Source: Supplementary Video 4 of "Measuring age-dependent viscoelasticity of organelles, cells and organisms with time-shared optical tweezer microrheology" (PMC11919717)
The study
The authors use a single time-shared laser as optical tweezers to measure the mechanical properties of protein condensates, of compartments inside zebrafish cells, and of tissue in living C. elegans.

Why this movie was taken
It shows the force-clamp routine used to test the nucleus. Microspheres 1 µm in diameter were injected into one-cell zebrafish embryos; progenitor cells were isolated about 4 h after fertilization. A bead in the cytoplasm is held by the optical trap, placed in contact with the nucleus, and pushed towards it with a constant force of 100 pN; the clamp starts about 5 s into the movie. Green is Lap2beta (Lap2β-GFP, a nuclear envelope protein); blue is Hoechst 33342 (DNA). Spinning-disc confocal, single merged panel. The paper does not say how the bead appears in these channels. The printed clock is in seconds, from 0.0 to 24.8 over 32 frames (about 0.8 s apart). Scale bar 10 µm.

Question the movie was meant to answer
How do the bead and the nucleus behave before, during and after a constant force is applied?

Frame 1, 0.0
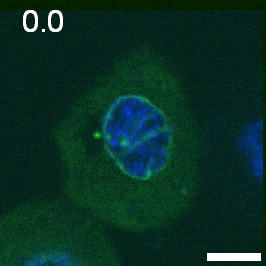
This is a progenitor cell from a blastula-stage zebrafish embryo, and the part under test is its nucleus. Lap2β sits in the inner nuclear membrane and, as known from other work, binds B-type lamins and chromatin, linking membrane, lamina and DNA into one load-bearing shell around a soft, viscous interior. Such a composite usually responds to a push in two ways, with an immediate elastic dent and a slower creep as chromatin and fluid rearrange. A constant 100 pN on a 1 µm bead should separate these: how far the envelope yields, how fast, and whether it recovers.

The cell is in interphase, since Lap2β forms a closed rim around decondensed, patchy chromatin. The nucleus is a smooth oval of roughly 12 by 15 µm. Lap2β streaks crossing its interior are probably envelope folds, which could offer spare membrane during indentation. The faint cytoplasmic signal is probably Lap2β in the ER.

The compact bright spot just outside the rim is presumably the bead, given its size and position. It lies in a patch of cytoplasm poor in Lap2β, perhaps a region lacking ER or one bleached by the laser. The envelope beside it shows no clear dent, so this is the resting state before the clamp.

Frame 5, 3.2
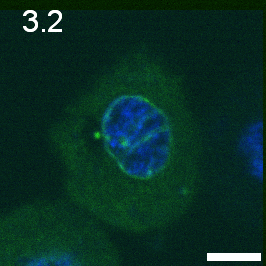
The nucleus is still in its pre-clamp state, and the trap is holding the bead at a steady position while the cell around it keeps shifting slightly. The bead stays put, but the envelope just above the contact site creeps toward it by about 0.2 to 0.3 µm over the 3 seconds, so the stretch at bead level now looks a little flatter. The far side of the nucleus, the Lap2β folds and the interior Lap2β spot barely move, so this is a small local change of shape, not movement of the whole nucleus. The cell's edge on the bead side also seems to creep outward, so cytoplasmic flow or cortical activity is probably deforming the nucleus. Gentle contact with the stationary bead may contribute to the flattening, though a slight focus change could mimic this.

The Lap2β rim remains closed and the chromatin decondensed. This slow drift sets the background against which the 100 pN response must be judged.

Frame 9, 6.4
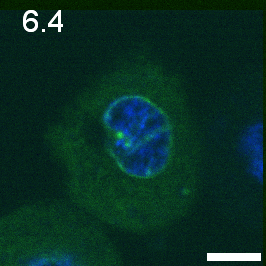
The nucleus yields to the 100 pN push, and most of this first response falls between 5.6 and 6.4 s. At 5.6 s the bead is still in place and the Lap2β rim undented, yet Hoechst in that frame already shows chromatin pressed back by 0.7 to 0.9 µm at the contact. The two channels are probably recorded a fraction of a second apart, so the push begins within this frame. By the next frame the bead has advanced about 4 µm and the oval is kidney-shaped, with a dent roughly 3 µm deep. That speed suggests a largely elastic response, although 0.8 s sampling could hide fast creep.

The far envelope stays nearly fixed, so the nucleus is being deformed rather than carried along; its surroundings probably anchor it. The chromatin patch and interior Lap2β spot ahead of the bead shift inward by less than 1 µm, so chromatin is being compressed or displaced sideways. The Lap2β rim curves inward on both sides, favouring indentation over piercing, but the tip is too faint to exclude a local break. Folds may be supplying membrane.

The bead probably had a gap of about 0.5 µm to close, weakening my earlier idea that contact flattened the envelope. The rim about 5 µm along from the contact was also slightly concave by 4.0 to 5.6 s, so this envelope flexes without being pushed.

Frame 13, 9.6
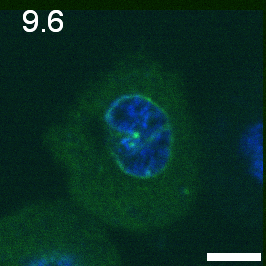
The nucleus keeps yielding under the sustained push, so the fast dent is now followed by creep. The bead advances another 3 µm or so in 3.2 s, by about 0.5 to 1 µm between frames. Its advance eases around 8 s but picks up again by 9.6 s, so there is no sign yet of an elastic limit. The open, chromatin-poor cleft deepens by only about 1 µm, so the bead is running ahead of it along a narrower path and its travel overstates the indentation. Even so, my "largely elastic" reading understated the viscous part. In isolated yeast nuclei held at constant force, creep over about 10 s has been linked to chromatin flow (PMC4490570).

The bead is now nearly halfway across the nucleus, while the far envelope stays put. It has passed the interior Lap2β spot and its chromatin patch, which moved inward by less than 1 µm, so chromatin is probably flowing aside rather than just being compressed ahead.

The broad dent has narrowed into a funnel. Lap2β now lines both flanks, which converge on the bead, favouring an envelope that is being drawn out or unfolded around it. The tip is hidden by the bead's own signal, so a local rupture there cannot be excluded.

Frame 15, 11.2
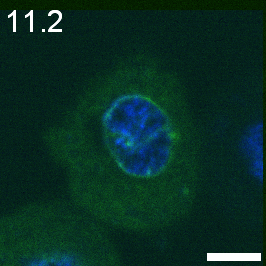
The nucleus loses its hold on the bead and springs back towards its resting oval. After creeping at 0.5 to 1 µm per frame, the bead advances about 3 µm by 10.4 s and another 4 µm by 11.2 s, reaching the far envelope. Resistance has clearly collapsed, so part of the advance I called creep may have been the start of this failure.

At 10.4 s the Lap2β funnel has been left behind: it ends bluntly about 2 µm short of the bead, and the gap holds little more Lap2β than the nucleoplasm. A bead still wrapped in membrane should trail a sleeve, so it has most likely broken through the envelope, although a tube too thin to resolve remains possible. In the same frame the far edge of the chromatin bulges outward by about 0.5 µm at the bead's level and is flat again by 11.2 s, as if the bead briefly pushed that wall from inside. This argues against a path above or below the nucleus.

The dent persists at 10.4 s, but the Lap2β rim has largely closed by 11.2 s and the interior Lap2β spot recoils about 0.6 µm, so the shell and chromatin had stored elastic energy despite the deep indentation. Chromatin lags behind the envelope, with a cleft still about 2 µm deep. It shows no obvious collapse or spill, so any hole is small in this section.

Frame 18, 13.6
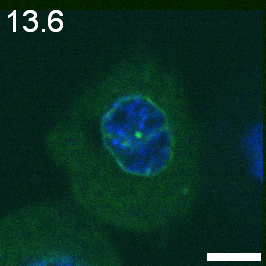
The nucleus goes on relaxing towards its resting oval while the bead reverses course, so net inward force on it has evidently ended. From the far envelope, the bead returns about 2.5 µm, then nearly 3 µm, then only 1 µm per frame, ending near mid-nucleus. The trap is probably bringing it back: in two other recordings from this study the bead also runs to or past the far side and is then returned. Recoil of a membrane-lined invagination could look similar, but the laser's state is not visible here.

Chromatin refills the cleft more slowly than the envelope closed. At the entry site its edge moves out by about 2 µm over 2.4 s, and the interior Lap2β spot drifts back a further 0.6 µm, a slow viscoelastic recovery after the fast spring-back. The near envelope regains a smoother, more continuous rim and bulges slightly outward.

The bead now appears sharp alongside focused chromatin and trails no resolvable Lap2β sleeve, so it probably lies in the nucleoplasm. The chromatin stays confined, so any rupture must be small or resealed. In another cell from this study, soluble nuclear GFP likewise showed no obvious leak after bead insertion.

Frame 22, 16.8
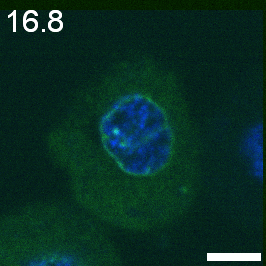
The nucleus briefly dents again at the original entry site, then rebounds as the bead jumps outward. The bead's return first slows to about 1 µm over 1.6 s and stalls near mid-nucleus. At 16.0 s the near Lap2β rim folds sharply inward by about 1.5 µm while the bead has hardly moved. Hoechst in that frame shows no matching dent, so the fold probably lasted only a fraction of a second. By 16.8 s the notch has gone and the bead has jumped about 3 µm, ending roughly 2.5 µm inside the near rim.

No bead touches the rim when it folds. A membrane tether could still link bead and envelope, perhaps drawn in and then released by an unseen trap movement, but the trap or the cytoplasm acting on the envelope directly would also fit. This stop-and-jump makes trap repositioning of the bead likelier than a smoothly slowing recoil.

The envelope refills within 0.8 s, so it remains elastic after deep deformation. It now sits slightly farther out. The dense Lap2β patch at the entry site rides on the notch and returns with it; a similar spot sat just inside the rim before the push, so it need not be new damage. The bead's overlap with Hoechst is probably an overlapping chromatin patch, though adhering chromatin is possible.

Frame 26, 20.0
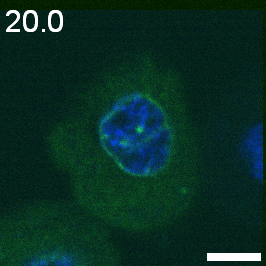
The nucleus keeps its shape while the bead goes back inward and then stops. The bead moves about 3 µm by 17.6 s and roughly another 1 µm by 18.4 s, settling near mid-nucleus about 1.5 µm from where it had stalled earlier. It then hardly moves until 20.0 s, so it is probably held by the trap or caged by chromatin or a membrane pocket.

Unlike the first push, this inward trip leaves no dent in the Lap2β rim at the entry site. The bead is therefore no longer pressing on the near envelope from outside, and any tether to it must be slack or lost, which weakens my tether idea. A bead free in the nucleoplasm fits best, although an existing invagination remains possible.

The bead leaves its Hoechst overlap behind, and a chromatin patch remains close to where it was, favouring overlap over adhesion. The interior Lap2β spot and chromatin barely shift, with the rim still closed in this section. The nucleus has not returned exactly to its first outline: the entry side sits about 0.6 µm farther out than before the push, and the section is rounder and about 3 to 5% larger. Slack envelope, slight swelling or a small focus change could each explain this.

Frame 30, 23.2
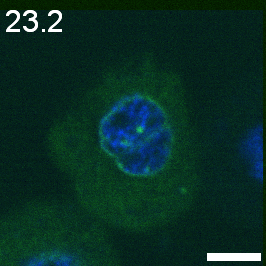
The nucleus has not fully settled: its envelope creases inward away from the entry site while the bead stays still. The near rim is almost straight at 20.8 s, begins to bow in around 21.6 to 22.4 s, and carries a clear notch, about 0.5 µm deep, by 23.2 s. Chromatin follows the same outline, so this is a change of nuclear shape rather than a patchy Lap2β signal.

The notch lies about 5 µm from the entry site, where the rim was already slightly concave just before the push. This stretch is therefore a place that bends readily, and the push is not needed to explain the bending, although it may have deepened it. The notch lies roughly in line with the oblique Lap2β streak crossing the interior, so an existing fold may be deepening and could begin to divide the nucleus into two lobes. Cytoskeletal or cytoplasmic pushing is the likeliest source of force; in yeast, microtubules drive much of such envelope fluctuation (PMC4490570). Loss of nuclear volume is unlikely, because the nuclear section does not shrink.

The bead's immobility near mid-nucleus argues against its own motion dragging the rim inward, and fits trapping or caging. The dense Lap2β patch stays at the entry site, and the chromatin stays confined.

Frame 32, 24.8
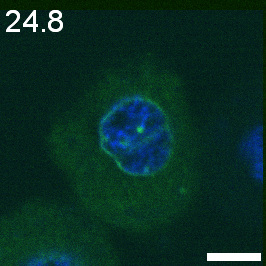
The nucleus smooths out its crease instead of dividing further. By 24.0 s the sharp notch has begun to open, and by 24.8 s it is a broad, shallow concavity, much like the one seen at this stretch just before the push. My suggestion of a fold dividing the nucleus into two lobes now looks unlikely; the envelope is more probably flexing on a scale of seconds as it yields to cytoskeletal or cytoplasmic forces. The end of the nucleus farther from the notch also flattens by roughly 0.4 µm, which fits such flexing, although a small focus drift could contribute.

The bead stays near mid-nucleus and the chromatin around it barely moves, so it is still held by the trap or caged; without knowing the laser's state, I cannot tell which.

Overall, the nucleus dented quickly at 100 pN, crept, lost its hold on the bead and largely regained its outline, ending slightly rounder with its entry side a little farther out. The Lap2β rim closed again and chromatin remains confined in this section. The Lap2β left behind as the bead broke free, and its later travel without denting the rim, make the nucleoplasm its most likely final compartment, though a thin membrane pocket is not excluded.

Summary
The nucleus is a soft, chromatin-filled body bounded by an envelope in which Lap2β, as known from other work, links membrane, lamina and chromatin. From 0 to 5.6 s it was a nearly steady oval with the bead just outside. Between 5.6 and 6.4 s the bead advanced about 4 µm and dented the near envelope by roughly 3 µm, while the far side stayed almost fixed. To 9.6 s the bead crept about 3 µm farther, drawing the dent into a Lap2β-lined funnel. Resistance then collapsed: the bead left the funnel behind, reached the far envelope by 11.2 s and made the far chromatin edge bulge briefly, while the near rim sprang back, releasing stored elastic energy. Chromatin refilled the cleft over the next 2.4 s as the bead returned to mid-nucleus. At 16.0 s the entry site folded inward again, then rebounded by 16.8 s as the bead jumped outward. The bead moved back inward and was nearly still from 18.4 s. The envelope creased away from the entry site by 23.2 s and largely smoothed by 24.8 s. The outline mostly recovered, slightly rounder and farther out on the entry side, and chromatin stayed confined in this section.

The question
The movie answers this largely. Before the clamp, the bead was steady and the nucleus undented at the contact (0.0–5.6 s). During the push, the nucleus dented fast and then crept (6.4–9.6 s), as expected of a viscoelastic body, before losing its hold on the bead (10.4–11.2 s). Afterwards, the envelope recoiled within a frame or so and chromatin over seconds (11.2–13.6 s), but the bead ended inside the nuclear outline, not at its starting place. The clamp's end is not marked. Two other recordings from the study show a similar overshoot and return, so the later movements (12.0–18.4 s) are probably trap repositioning, though this movie alone cannot prove it. The evidence favours entry into the nucleoplasm, but one optical section cannot fully exclude a thin invagination.

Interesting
1. The bead outran its Lap2β funnel at 10.4 s and ended within the nuclear outline without a visible sleeve, so it most likely crossed a small rupture that closed; confidence is moderate. In another cell of the study, soluble nuclear GFP showed no obvious leak after bead insertion. Z-stacks with a membrane dye, plus a nuclear-import reporter in the same cell, would distinguish a resealed hole from a membrane pocket.

2. The envelope and chromatin recover at different speeds. The Lap2β rim largely closed by 11.2 s while the chromatin cleft, then about 2 µm deep, took until about 13.6 s to fill. A Hoechst-poor region beside the bead's path, present from the start, also enlarged after the push and persisted to 24.8 s. Chromatin may flow slowly and rearrange partly plastically while the envelope recoils elastically. I am moderately sure of the changes, less of their cause, since focus and bleaching could contribute. Volumetric tracking of labelled histones after smaller, non-penetrating pushes would test this.

3. The envelope creases about 5 µm from the entry site at about 21.6–23.2 s while the bead is still. The same stretch was slightly concave before the push, at 4.0–5.6 s, so this is probably ongoing flexing rather than damage, perhaps deepened by slack membrane; confidence is moderate. Undisturbed nuclei would provide the baseline, and actin or microtubule inhibitors could test the force's source.

